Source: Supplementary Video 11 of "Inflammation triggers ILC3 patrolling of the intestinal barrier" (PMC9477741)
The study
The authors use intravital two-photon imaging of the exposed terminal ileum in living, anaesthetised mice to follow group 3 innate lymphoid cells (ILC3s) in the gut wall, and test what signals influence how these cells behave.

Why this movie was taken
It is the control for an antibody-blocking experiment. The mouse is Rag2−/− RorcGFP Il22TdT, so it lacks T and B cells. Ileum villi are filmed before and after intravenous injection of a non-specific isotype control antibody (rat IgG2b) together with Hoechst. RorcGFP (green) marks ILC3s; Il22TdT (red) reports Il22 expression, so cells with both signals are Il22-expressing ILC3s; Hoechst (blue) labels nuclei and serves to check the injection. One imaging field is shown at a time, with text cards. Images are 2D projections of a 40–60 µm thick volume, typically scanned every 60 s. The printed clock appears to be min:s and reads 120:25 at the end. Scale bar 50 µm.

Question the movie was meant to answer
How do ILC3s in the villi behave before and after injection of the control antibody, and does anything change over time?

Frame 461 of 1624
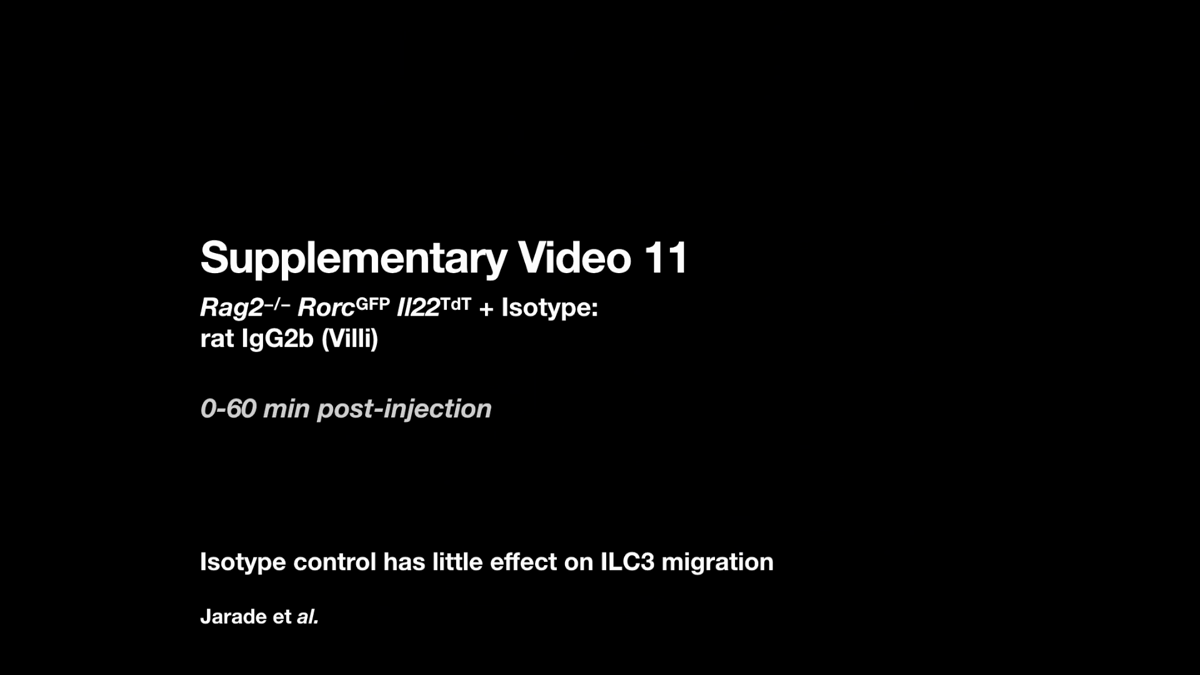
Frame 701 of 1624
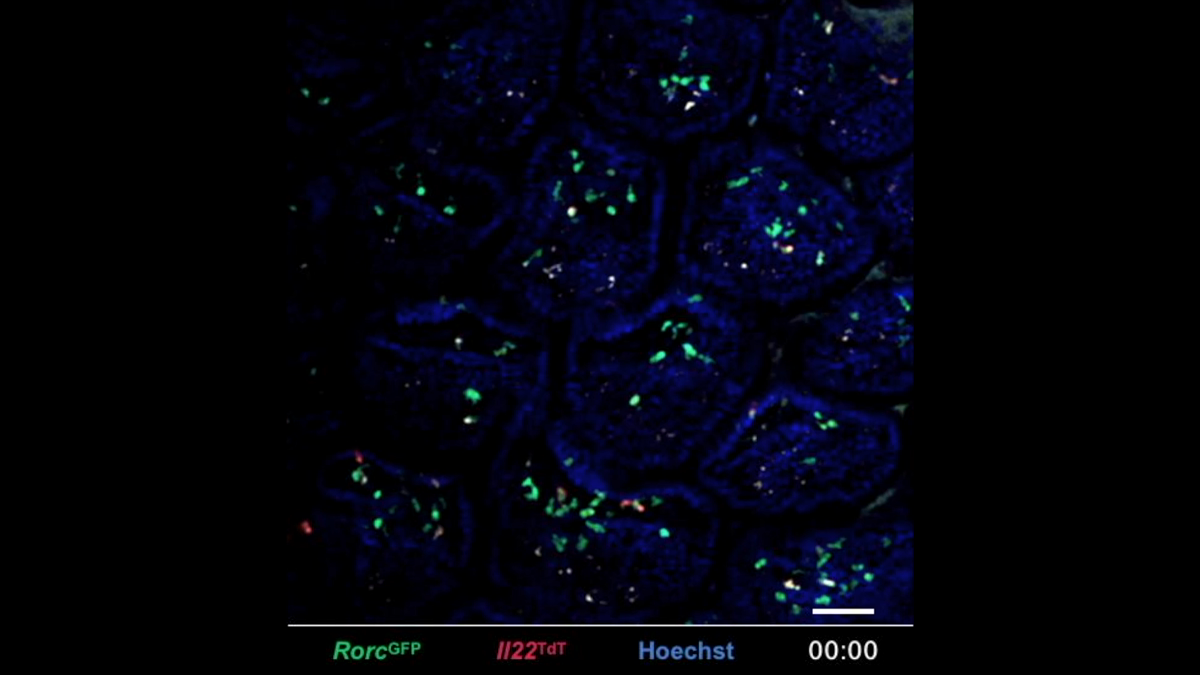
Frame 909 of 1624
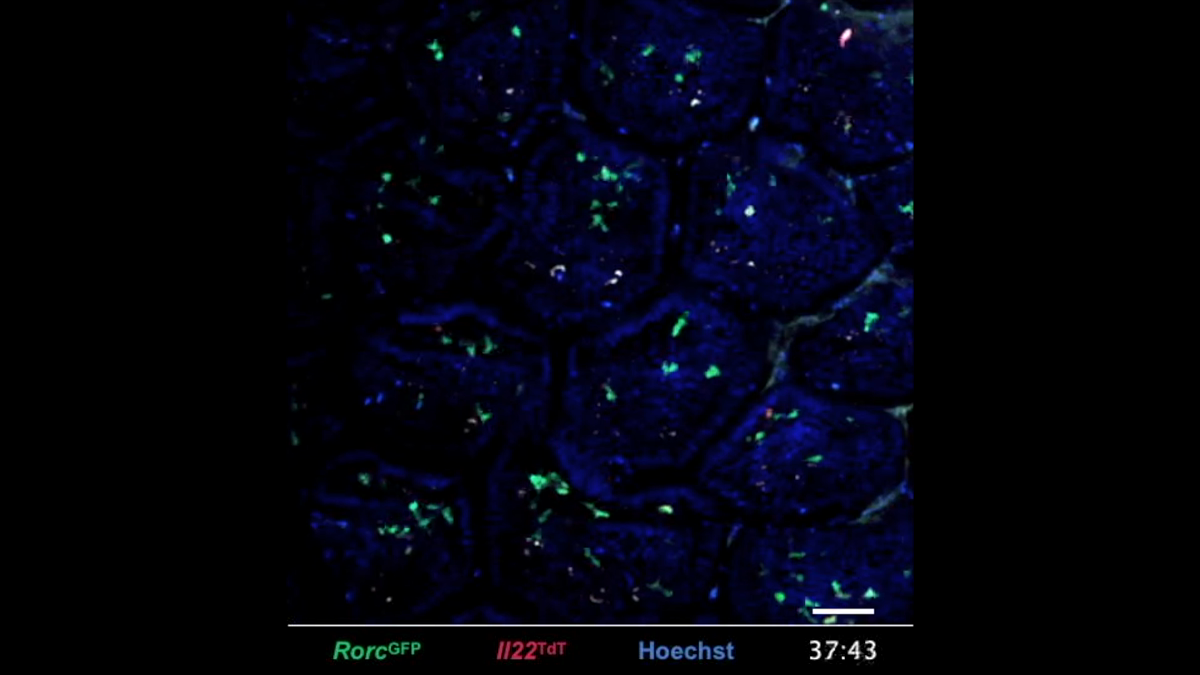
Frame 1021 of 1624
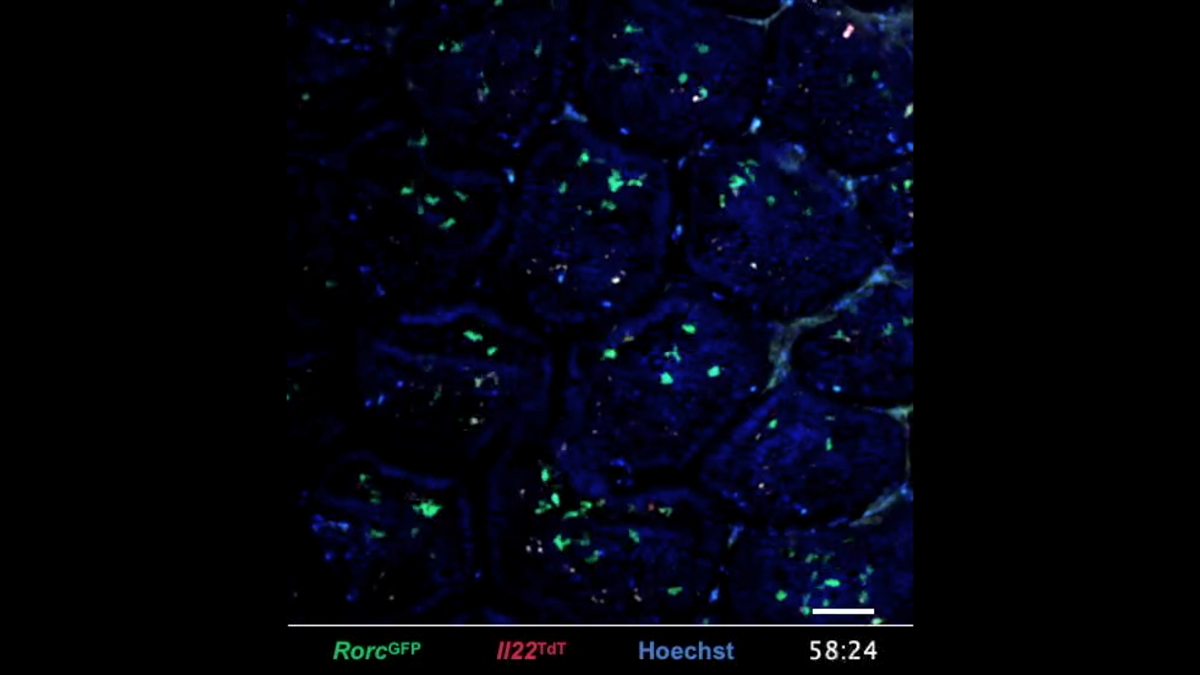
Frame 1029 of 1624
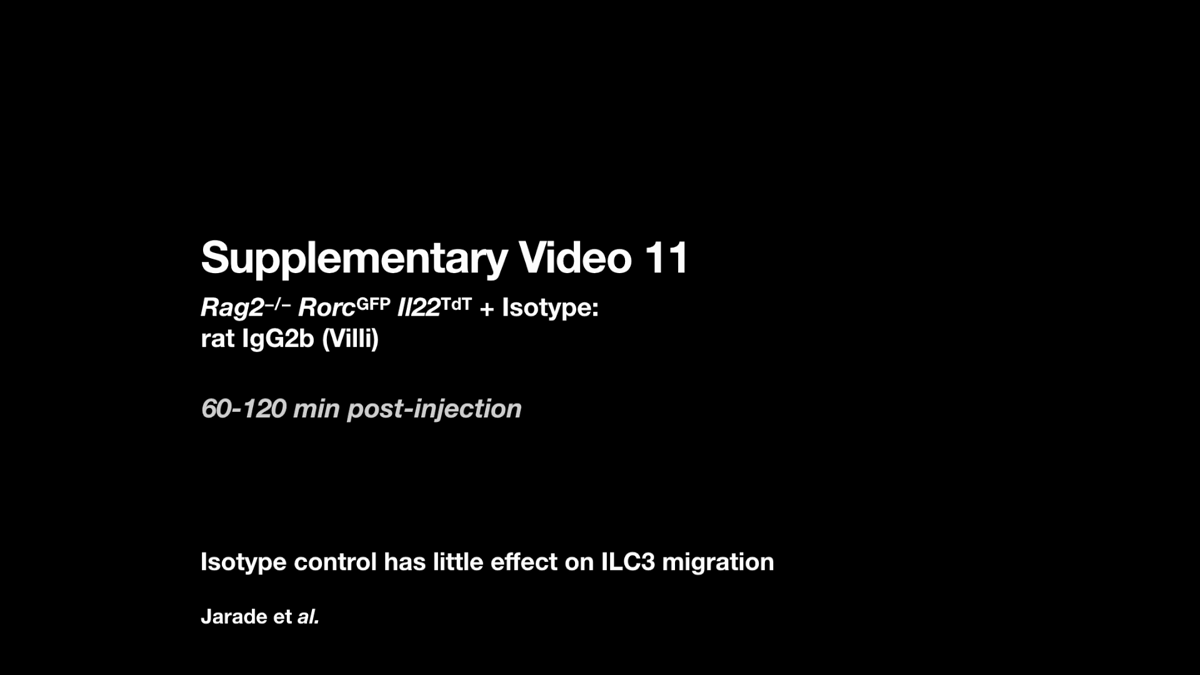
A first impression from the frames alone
RorcGFP cells repeatedly lie beside one fixed pale cell, as if revisiting a landmark. Seen: a compact body with signal in several channels stays within about 5 µm in the sampled views from 00:00 to 58:24. RorcGFP cells lie beside or against it at about 00:00, 07:18 and 15:49, are mostly away at 24:20 and 32:51, and are against it again at 37:43 and 40:09. The notes describe one brief contact in a different villus; here the visits appear to recur at a single site. Established: gut phagocytes are often sessile and autofluorescent, and supply IL-23 and IL-1β to ILC3s. Inference: ILC3s may return to resident phagocytes for intermittent cytokine sampling, which could explain patchy Il22 expression. Because the pale body stays in view, disappearance of nearby ILC3s is also less easily blamed on a large depth shift. Crowding in a small core could produce the same visits by chance.

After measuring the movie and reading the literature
Gut immune cells passing a fixed pale speck
In one gut villus, moving immune cells passed or overlapped one stationary pale speck about three times in an hour, but similar specks were not visited more often than nearby tissue, so a chance or shared route explains it better than returns to a landmark.

Three things the idea needs cannot be tested here: contact in depth, whether one ILC3 comes back, and whether the pale body is a phagocyte. The one test that could be run, whether pale bodies get more visits than nearby tissue, came out against it.

What is seen is one pale body in one villus. It stays within about 5-6 µm for the hour, 2-3 µm of that being shared drift. It is mostly neutral grey when no GFP lies on it and smaller than nearby GFP cells. That fits a broadband autofluorescent granule or granule-laden cell, but this is inference; the authors had a background detector.

Across all 49 images GFP signal reaches it in about three episodes, at about 6-11, 18-29 and 36.5-44 min. The first reader's times are partly wrong: at 15:49 the nearest GFP is about 16 µm away, and at 24:20 a cell overlies the body. The first and third passes take similar paths. The third cell vanishes within one 73 s interval, so cells probably leave in depth.

Does crowding explain it? With bodies and controls both inside ILC3-occupied tissue, 8 bodies in this block had 2.00 visits against 2.37 nearby (p=0.46), and 60 bodies from two movies had 1.90 against 1.77 (p=0.61). The measure does detect the focal site. With a copy of the body pasted at random occupied positions in all villi, 4-5% reach its visit count, and 41% at the strictest threshold.

Some results go the other way. In its own villus the count is rare (P at most 0.006 at three thresholds, 0.069 at the strictest), though those positions share few cells. Six of 60 bodies rank in the top 5% where three are expected, two of them among the 8 here; at a higher threshold it is 2 of 53. Video 5 bodies had more GFP beside them but fewer visits, and may not be autofluorescent. An earlier figure suggesting avoidance came from an uneven control and is withdrawn.

The paper neither reports nor plots such visits. Extended Data Fig. 5d shows the specks unmarked, and Extended Data Fig. 8 draws a DC signalling to a patrolling ILC3 through IL-23 and IL-1β, without revisiting. The nearest published measurement I opened times ILC2-T cell contacts in small bowel, mean 8.54 min.

I conclude that the passes are real in projection, but the landmark reading is not supported. Chance or a shared route is the better account of this single site.

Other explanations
(a) Real preference for this one body (phagocyte or other niche): about 12%. For: locally rare visit count; pass A seemed slow beside it (my rough estimate from a check, about 1.5 µm/min over 3.7 min). Against: no visit excess over 60 bodies; null runs have a median of 5 images, about 6 min, and the paper plots arrest coefficients near 50-60% for this isotype.
(b) Shared route along an unseen vessel, lacteal or tissue edge: about 30%, included in the main explanation. For: A and C take similar paths. Against: only 2 passes; nothing labels the route.
(c) The body is a stationary GFP+TdT+ ILC3: about 10%. For: double-positive cells can look near-white here; not every clean sample is neutral. Against: small, immobile, mostly neutral grey.
(d) One ILC3 returning: untested.
(e) Threshold splitting: contributes, as visits fall from 5 to 3.
(f) Drift, repeated or spliced frames: excluded as the cause.

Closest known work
PMC9477741 (opened; source): same movies; patrolling and arrest measured; DC-to-ILC3 cytokine signal drawn; no visits to pale bodies.
PMC8415880 (opened, by keyword; nearest): intravital ILC2-T cell contacts in mouse small bowel, mean 8.54 min, up to 48 min. Same: ILC contacts timed in living gut. Differs: ILC2, labelled T-cell partner, helminth infection, no repeat visits to a fixed cell.
PMC4733039 (opened, by keyword): live imaging of ILC3s moving in and out of colonic cryptopatches in Rag-/- mice; no visits to sessile phagocytes in the passages read.
PMC7067862 (opened, by keyword; abstract in search): CX3CR1+ macrophage network along mucosal vessels; no ILC passage found.
PMC4536571, PMC8741296 (not opened, abstracts only): macrophage IL-1β and ILC activation.
Left as new: only one unexplained cluster of visits at one body, not a supported behaviour.

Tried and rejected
A strict GFP mask missed dim approaching cells and its control covered mostly empty villus, making the site look special. An unrestricted ring control gave bodies nominally more occupancy and visits (9 bodies: 0.16 vs 0.11, p=0.36; 1.67 vs 0.92, p=0.12) and 2 pre-injection bodies with 3.00 vs 0.80 visits. The next control limited null positions, but not bodies, to occupied tissue, so its low body occupancy (0.19 vs 0.36, p=0.013, 13 bodies; 91 pooled, including Video 5) was biased; I withdraw that as evidence of avoidance. With both restricted it is not significant in this block (p=0.11); the pooled deficit (0.52 vs 0.64, p=0.001) comes mainly from Video 10 and may partly reflect pale signal masking GFP. Other blocks of this movie: before injection 8 bodies, visits 2.12 vs 1.73 (p=0.38); second hour 4 bodies, 1.25 vs 1.61, occupancy 0.89 vs 0.80. Video 5 occupancy went the other way.

